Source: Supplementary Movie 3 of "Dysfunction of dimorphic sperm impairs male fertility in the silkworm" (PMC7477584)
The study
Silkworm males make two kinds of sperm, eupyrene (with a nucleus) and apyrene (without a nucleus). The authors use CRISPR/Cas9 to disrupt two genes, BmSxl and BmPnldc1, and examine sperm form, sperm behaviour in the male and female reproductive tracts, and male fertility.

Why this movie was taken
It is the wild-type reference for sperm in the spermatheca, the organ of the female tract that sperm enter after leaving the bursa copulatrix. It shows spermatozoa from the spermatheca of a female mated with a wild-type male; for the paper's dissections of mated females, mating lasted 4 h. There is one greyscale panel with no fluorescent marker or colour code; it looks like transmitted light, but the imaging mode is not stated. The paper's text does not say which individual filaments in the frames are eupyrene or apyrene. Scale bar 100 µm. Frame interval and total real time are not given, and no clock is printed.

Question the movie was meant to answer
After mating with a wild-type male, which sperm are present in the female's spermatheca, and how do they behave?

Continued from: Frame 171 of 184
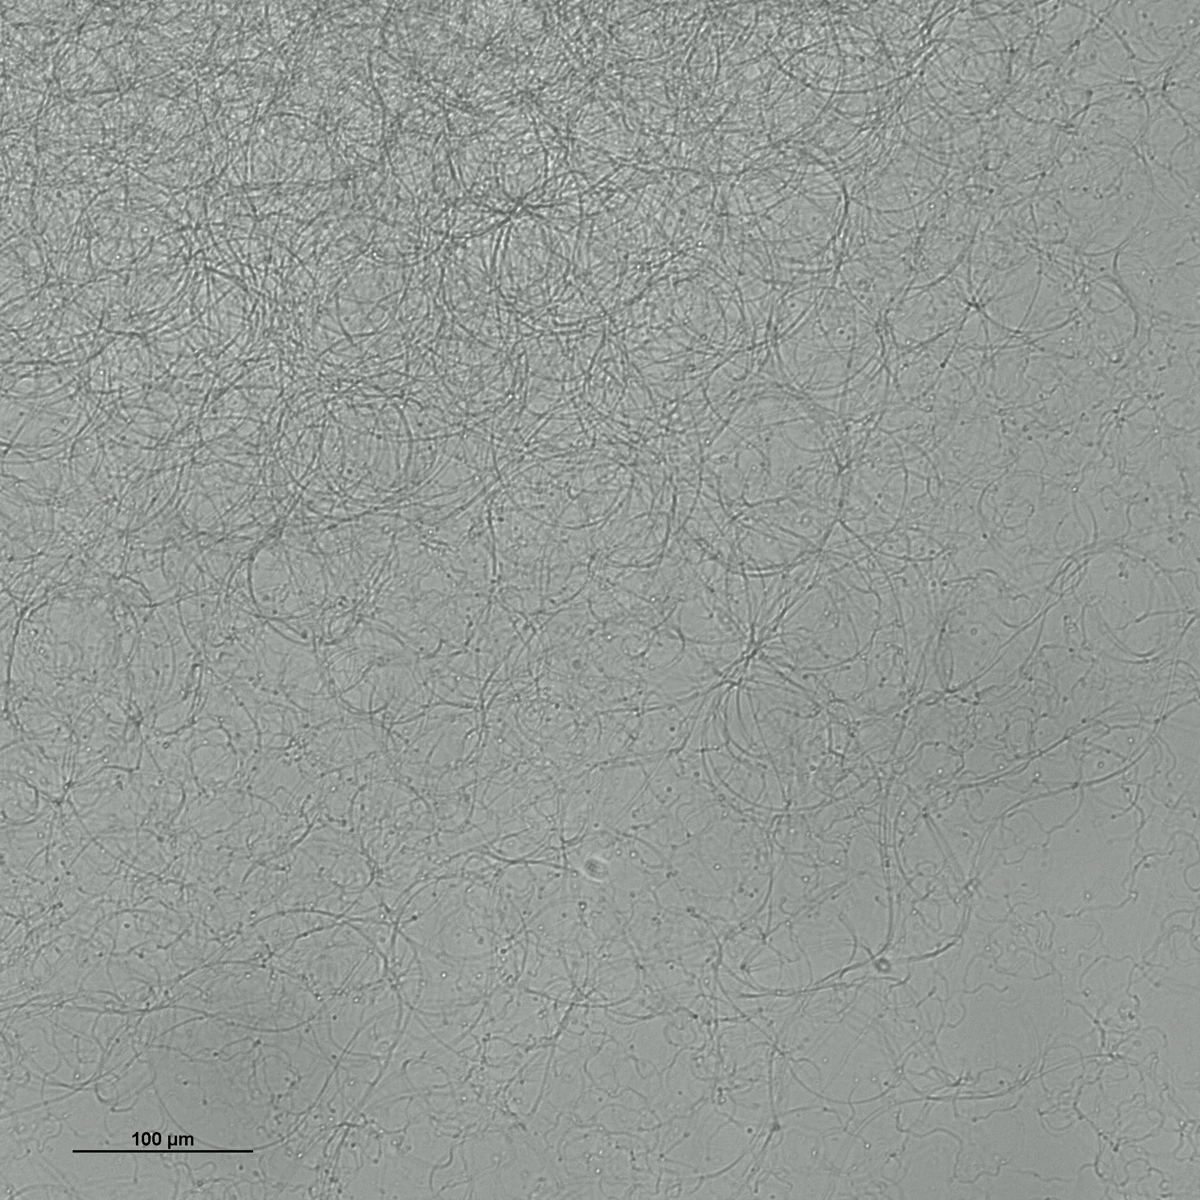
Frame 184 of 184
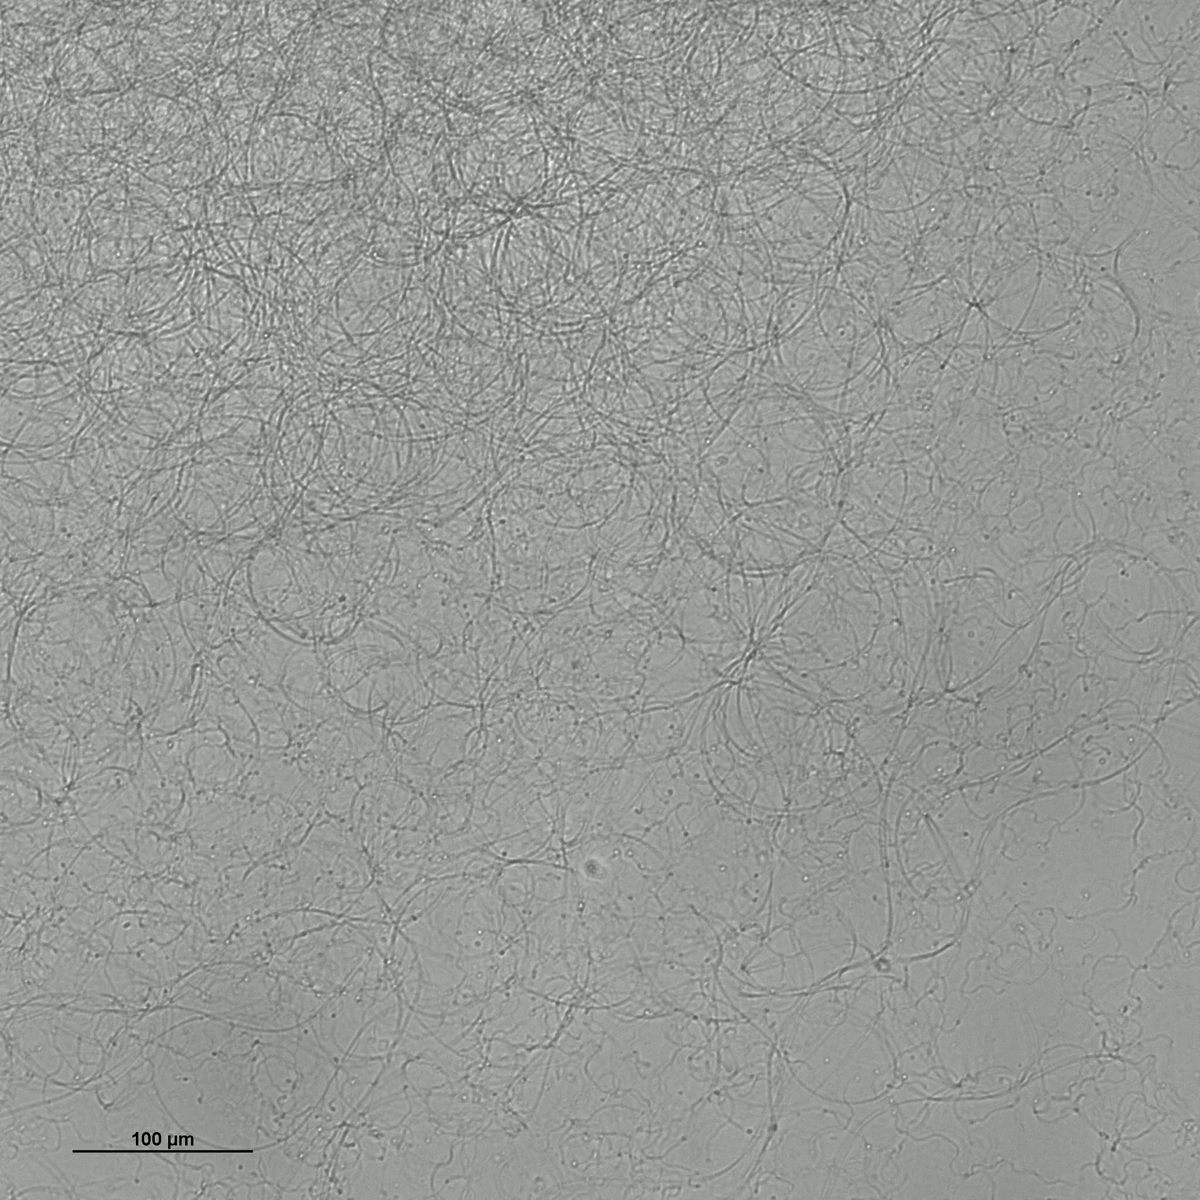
The kinked sperm are as active at the end as earlier, and the smooth framework still stands. The small loop at the sparse side gives way to a strand running past its neighbour, and other kinked filaments take new bends. The nested smooth rings remain around the same centre, while the broad loop below keeps its fainter rim without recovering. Both main star-shaped convergence points have not moved, and no sperm is clearly seen swimming free.

The wild-type sample therefore contains two sperm forms with different behaviour: long smooth arcs that change slowly, and fine kinked filaments that bend continually. The paper's mutant movies make eupyrene and apyrene the likely identities, so both types probably reached the spermatheca, with the apyrene sperm the more active. A nuclear stain is still needed to prove it, and without a clock only relative activity can be stated.

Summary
Silkworm males transfer eupyrene sperm, which carry the fertilising nucleus, and anucleate apyrene sperm, which eupyrene sperm need to reach the spermatheca (PMC8970482). The spermatheca sample contains two forms from frame 1. Long, smooth sperm lie in arcs, rings and star-shaped convergence points and make a framework that lasts to frame 184: the main convergence points stay within about a micrometre, and rings about 65, 68 and 98 µm across persist in place. The broad loop loosens slightly around frames 159–171; otherwise the rings show no clear cycle of breaking and re-forming. Fine, kinked filaments, many with a dark knob near an end, bend throughout, and in sparse areas they lose their earlier postures faster than smooth sperm do. One forms a small loop around frames 93–116 and opens it by frame 184. The activity neither fades nor builds up. Dynein-driven bending probably powers it; the slower shifts of smooth sperm could be their own or pushed by neighbours. Nearly half the frames almost copy the one before, and real time is unknown, so no speed can be given.

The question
The movie, read beside its companions, largely answers it. Two sperm forms are present (frames 1–184). Free sperm in the spermatheca after mating with males lacking BmPnldc1, which cannot deliver eupyrene sperm, are almost all kinked; sperm in the bursa after mating with males lacking BmSxl, which make no normal apyrene sperm, are smooth. The smooth sperm here are thus probably eupyrene and the kinked ones apyrene, so both types probably arrived. The kinked sperm bend actively while the smooth ones change slowly, and no intact bundle is obvious. No sperm is clearly seen swimming free, no nuclear marker proves identity, and behaviour after dissection may differ from that in the intact organ.

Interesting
1. Smooth arcs persist while neighbouring kinked filaments keep bending in the same fluid. The likely reason is greater apyrene motility; greater stiffness or adhesion of the longer eupyrene sperm could add to it. Confidence is high in the contrast, moderate to high in the identities. DNA staining after live imaging of the same cells would test them.

2. Smooth sperm shift slowly here but lie almost still in the bursa after mating with males lacking BmSxl. They may have become weakly motile by the time they reach the spermatheca, or apyrene sperm may push them; the two organs also differ. Confidence is moderate in the difference, low in its cause. Imaging eupyrene sperm from one organ with and without live or immobilised apyrene sperm would separate these.

3. Star-shaped convergence points and rings last from frame 1 to 184. They could be sperm–sperm adhesions, attachments to glass, remnants of bundles, or flagella resting at a preferred curvature. Confidence is high in persistence, low in origin. Nuclear staining, electron microscopy, non-stick glass and ATP depletion would help distinguish these.

